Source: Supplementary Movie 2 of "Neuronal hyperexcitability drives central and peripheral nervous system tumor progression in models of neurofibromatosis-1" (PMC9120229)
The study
The authors culture central and peripheral neurons from mice carrying different germline Nf1 mutations, record their electrical and calcium activity, and ask how this relates to factors the neurons secrete and to tumour growth.

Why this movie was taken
It is the Nf1+/neo example in a set of three genotypes (wild type, Nf1+/neo, Nf1+/1809). It shows primary retinal ganglion cell (RGC) cultures from postnatal day 4-10 mice with one Nf1 copy inactivated by a neomycin cassette, with no drug treatment named. After about 10 days in culture, cells were loaded with the calcium dye Fluo-8 (grey; brighter when calcium rises). Single panel, wide-field view, ×10 objective, with LED illumination/photo-stimulation during recording. The methods give 15 Hz acquisition and a 1 × 1 mm field at 2048 × 2048 pixels; whether this 300 × 300 pixel, 300-frame file keeps that field and rate is not stated. No clock or scale bar is visible in the frames supplied.

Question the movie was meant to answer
What calcium activity do Nf1+/neo RGC neurons show in culture, in which cells and how often, for comparison with the other genotypes?

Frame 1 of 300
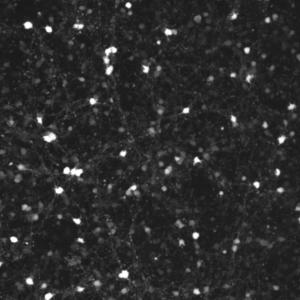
These are retinal neurons, cultured about ten days and carrying one working copy of Nf1, and they have rebuilt a sparse network: rounded somata, single or in small clumps, lie over a faint mesh of neurites, some running from bright cell bodies. When a neuron fires, depolarisation opens voltage-gated calcium channels; calcium enters, Fluo-8 brightens within tens of milliseconds, then fades over roughly a second or more as pumps and exchangers clear the calcium. The soma therefore reports bursts more reliably than single spikes. Neurofibromin, the Nf1 product, restrains Ras, and other work also links its loss to altered ion-channel function and excitability. The recording asks which cells produce transients, how often, and whether they fire together; light is also delivered, so evoked and spontaneous activity may be hard to separate.

At this moment the culture shows a wide spread of somatic Fluo-8 signal, with several dozen bright cells among many dim ones. One frame cannot say which are firing. A bright soma may be mid-transient, but it may equally hold more dye, have high resting calcium or be a dying cell; dim somata may be quiet, poorly loaded or out of focus. Only changes within each cell will decide.

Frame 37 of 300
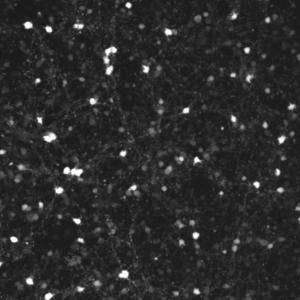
Two sets of neurons are in opposite phases: one is recovering while another begins to fire. About a dozen clear somata, mostly in the lower half and along the bottom edge, start bright and fade together until about frame 40, the decay of activity already under way at frame 1. Calcium pumps and exchangers are probably overtaking entry as their firing subsides.

Meanwhile four separated, dim somata take up calcium almost as one: one becomes clearly bright, another lies at the margin of the field, a third below them and a fourth near mid-field. Their Fluo-8 signal starts to climb near frame 16, is nearly full by frame 27 and stays high to frame 37; a fifth cell in the upper half follows more slowly. A rise over about ten frames and a rounded plateau suggest a burst that keeps calcium entering faster than it is cleared. From frame 31 a second group joins: four somata in the upper half and three on the side opposite the margin cell.

Several widely separated cells share each onset, which makes chance unlikely and points to common synaptic input or a light response. Most of the brightest cells and clumps hold steady, though saturation could hide transients in them.

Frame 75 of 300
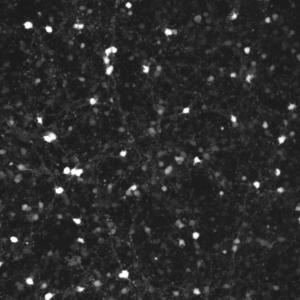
Firing passes between groups in sequence, and the first group is already starting again. The four somata that rose near frame 16 decay smoothly, half recovered at about frame 48 and near rest by 69, then turn upward again from about frame 72. This gradual fall is what pumps and exchangers produce once a burst wanes. The seven that joined at frame 31 peak at about 41 to 46 and are half recovered by 51 to 58. So the two groups start about fifteen frames apart but recover close together.

As they recover, the dozen lower-half and bottom-edge somata that were fading at the start take up calcium again from about frames 45 to 53, crest near 58 to 66 and are declining by 75. These cells therefore repeat too. Two neighbouring somata near the upper corner switch on together at frame 41, hold about twenty frames and recover, and single somata near the upper and bottom edges fire long transients of their own.

Separated cells keep the same company through both rise and fall, so they probably form co-active groups with shared drive. A single light stimulus is a poor explanation, because the groups start at different times. The brightest cells and clumps remain steady, consistent with dye load, high resting calcium or saturation.

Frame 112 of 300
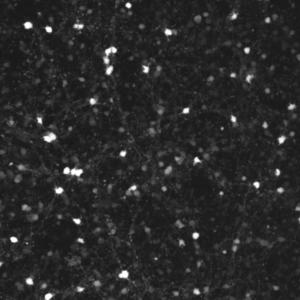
The first four neurons fire a second time, so their activity is rhythmic and not a single event. The same separated somata that rose near frame 16, including the one at the margin, climb from about frame 72, peak near 85, are half recovered at about 94 and are back to rest by about 112. The fifth cell that had joined their first burst stays quiet, so membership is not fixed. The two starts lie about 55 frames apart, close to four seconds if the file keeps 15 Hz.

Three of the four upper-half somata from the second group then begin to fire from about frame 105, while the fourth stays quiet. The lower-half and bottom-edge somata also start their next rise at about frames 100 to 108, again some 55 frames after the last. Long transients in two somata near the upper edge and one near the bottom meanwhile clear.

One small soma beside a large bright clump works on a faster scale, with three transients that each rise within a frame or two, about ten frames apart, from frame 91. Such differences between cells point to several firing patterns in one culture, probably reflecting different cell types or inputs. Most somata still show no transient, and the brightest are too near saturation to judge.

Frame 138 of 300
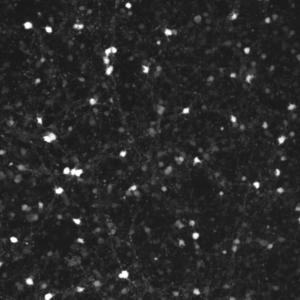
The first four neurons fire a third time, now with three partners that last fired near frame 41. From about frames 115 to 120 the four separated somata rise again, and with them the soma beside a steady bright cell in the lower half, one along a neurite toward the side margin, and one above it near the same margin. All crest at about frames 131 to 135 and are just starting to decline at 138. The fifth cell that sat out the previous round rejoins. These partners have thus skipped one of the rhythm's cycles, which suggests that they respond to only some rounds of shared drive.

The upper-half group moves out of step: three of its members peak near frames 115 to 118 and decay while the others rise. The lower-half and bottom-edge somata also crest at about frames 112 to 121 and then clear their calcium.

Three more widely separated somata, one near the upper edge, one toward the upper side and one at the bottom edge, all light up within a frame or so of 133. Each rises in about five frames, so common input or light could have recruited them, but most of the culture does not respond. Several groups are active on overlapping schedules, with no field-wide event.

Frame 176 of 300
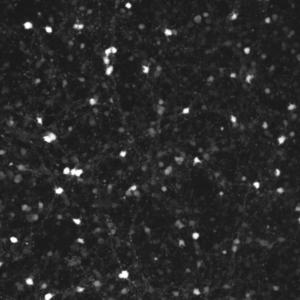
The first four neurons fire again, and this time their partners are the upper-half group. After falling to rest at about frame 155, the four separated somata rise from frame 158 and peak near 169. All four upper-half somata start with them, within about two frames, including the one that missed the previous round. By contrast, the soma beside the steady bright cell in the lower half and its two companions toward the side margin stay out and are back at rest by about frame 175. The two partner groups have taken turns, which suggests that each needs a long recovery, or that one inhibits the other.

The lower-half and bottom-edge somata swell together once more from about frame 160, reaching their crest at about 170 to 180. The two neighbouring somata near the upper corner repeat their long transient too, starting at frame 143 and half recovered by about 174. Of the three single somata that lit near frame 133, two clear quickly and one decays more slowly.

Recovery followed by renewed entry in so many identified cells shows that these are reversible transients in excitable, living neurons. The brightest somata and clumps remain steady, so they add little evidence about firing.

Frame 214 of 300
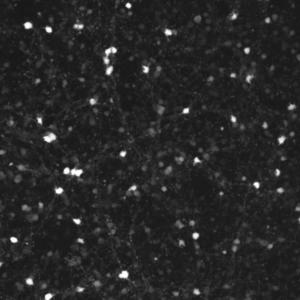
The partners change places again: the first four neurons fire their fifth burst, now with the lower-half and side-margin trio. The four separated somata fall to rest near frame 191, rise from about 194 and peak near 207. The soma beside the steady bright cell in the lower half, the one along the neurite and the one above it toward the margin rise with them or within a few frames and crest at about 206 to 210. The trio has now fired near frames 41, 132 and 208. The upper-half group, which fired last round, is silent and back at rest by about frame 213. Alternation over successive rounds makes a long refractory state or mutual inhibition between the two partner groups more plausible, though the movie shows neither directly.

The first group's starts are also drawing closer, from about 55 frames apart in its first cycle to about 36 in this one, so its rhythm is speeding up.

The lower-half and bottom-edge somata have cleared their calcium together and reach a low near frame 213. A soma near the upper side fires a clear transient peaking at about frame 197, and one near the bottom edge gives its second. The two neighbours near the upper corner stay quiet.

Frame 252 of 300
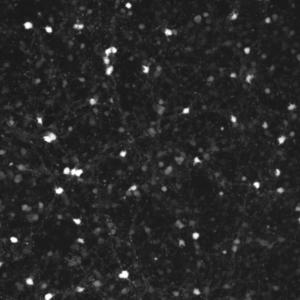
The alternation holds for another round: the first four neurons fire a sixth time with the upper-half group, while the trio rests. The soma beside the steady bright cell in the lower half and its two companions toward the side margin are half recovered by about frame 220 and near rest by 252. The four separated somata fall until about frame 227, rise again from about 230 and peak near 244. All four upper-half somata start within about two frames of them and crest at about 242 to 245, so that by 252 both sets are on the way down.

The first group has fired about every 36 frames over its last two cycles, roughly 2.4 seconds if the file keeps 15 Hz, whereas each partner group fires at about every second round, some 75 frames apart. A shared rhythm that partners can follow only every other time would produce this pattern; light pulses could set such a rhythm only if different cells answered alternate pulses.

The lower-half and bottom-edge somata run on their own slower cycle. They rise from about frame 217, crest near 230 to 236 and are half recovered by about 247. One soma near the upper edge gives its third long transient. Most other somata, including the brightest, show no transient.

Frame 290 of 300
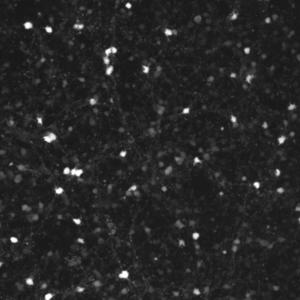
The trio takes its turn again with the first four neurons, which fire their seventh burst. The four separated somata rise from about frame 262, peak near 273 and are back down by 289. The soma along the neurite and the one above it toward the side margin start within two frames of them and crest at about 272 to 273. The third member, beside the steady bright cell in the lower half, responds only weakly, so its recruitment is failing or its calcium entry is small. The upper-half group sits this round out and is at rest by about frame 288.

The two neighbouring somata near the upper corner fire their third long transient, from frame 260 to about 288. Their starts, about 102 and 116 frames apart, match neither the first group's rhythm nor the lower-half one. The lower-half and bottom-edge somata are also at their crest again, near frames 284 to 288, and two somata in the upper half that had long been quiet take up calcium from about frames 278 and 284.

Several rhythms with different periods run at once, which argues against one light schedule driving all the cells and favours activity generated within the culture. No field-wide burst has appeared.

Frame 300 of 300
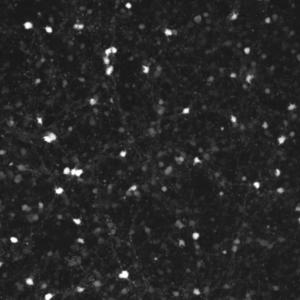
The recording ends as the first four neurons begin their eighth burst, with the upper-half group again as partners. The somata at the side margin, above it, below it and near mid-field start to regain calcium at about frame 291. All four upper-half somata follow about three frames later and are still rising at frame 300. The trio that fired last round is quiet. The alternation of partners thus continues to the end, although this round is cut off before it peaks.

The network shows no sign of stopping. Successive bursts of the first group have drawn together, from about 55 frames apart early on to about 30 now, while each has become briefer and smaller. Shorter bursts would admit less calcium, although dye bleaching probably also reduces the signal. The lower-half and bottom-edge somata, the pair near the upper corner and one late-firing soma in the upper half are all clearing their calcium.

Overall, these Nf1+/neo neurons show strong, repeated transients in several groups of separated cells, each with its own rhythm, and no network-wide burst. The steady brightest somata remain uninformative. Other work attributes increased RGC activity to Nf1 mutation (PMC11157622), but this recording alone cannot measure that effect or prove that all of the activity is spontaneous.

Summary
These Nf1+/neo retinal neurons form a culture in which groups of separated somata take up calcium together and do so repeatedly, while most somata stay steady. Firing should open voltage-gated calcium channels and brighten Fluo-8; pumps and exchangers then clear the calcium over some 20 to 30 frames. If the file keeps 15 Hz, it spans about 20 seconds.

A first group of four somata fires seven complete bursts, peaking near frames 34, 85, 131, 169, 207, 244 and 273, and starts an eighth near 291. Its starts draw together from about 55 to about 30 frames apart. From the third burst two other groups alternate as its partners: a trio in the lower half and side margin (near 132, 208 and 273) and four upper-half somata (near 169, 244 and again from 294). About a dozen somata, mostly in the lower half and along the bottom edge, follow a separate cycle of about 57 frames, and a pair near the upper corner fires three long transients. No network-wide burst appears. The brightest somata barely change, and most reach saturation.

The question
The movie answers well for this field. About 70 of roughly 400 detected somata show at least two calcium rises and nearly 60 at least three, mostly moderately bright or faint ones. Frequencies range from one event to seven complete ones in 300 frames; a few somata give brief transients about ten frames apart. Cells are synchronous within groups and staggered between them. The paper's wild-type example, measured the same way, has only two somata with repeated rises, while the Nf1+/1809 example has about 47. That agrees with greater activity in both mutants, but one field per genotype cannot establish it. In another Nf1+/neo field, the four repeating somata no longer repeat after tetrodotoxin, so sodium-channel spiking probably drives such events. RGC identity is not marked and stimulation times are unknown.

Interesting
Two partner groups alternate in joining the first group's bursts. They may follow a shared rhythm only every second time, because of a long refractory state, or inhibit each other. Confidence is high in the alternation and low in its cause. Glutamate- and GABA-receptor block, or paired patch-clamp, would test this.

The first group's bursts become more frequent, briefer and smaller. Shortening bursts could reflect changing excitability or network drive; bleaching probably also lowers amplitude, as the field dims by about a tenth. Confidence in the quickening is high, but in its cause low. Longer recordings with a ratiometric dye and logged light would help.

The brightest somata and clumps show almost no transients. They may be saturated, unhealthy, non-neuronal or quiet. Confidence in their steadiness is high, but in its cause low. Lower exposure, a viability dye and RBPMS staining for RGCs would help.

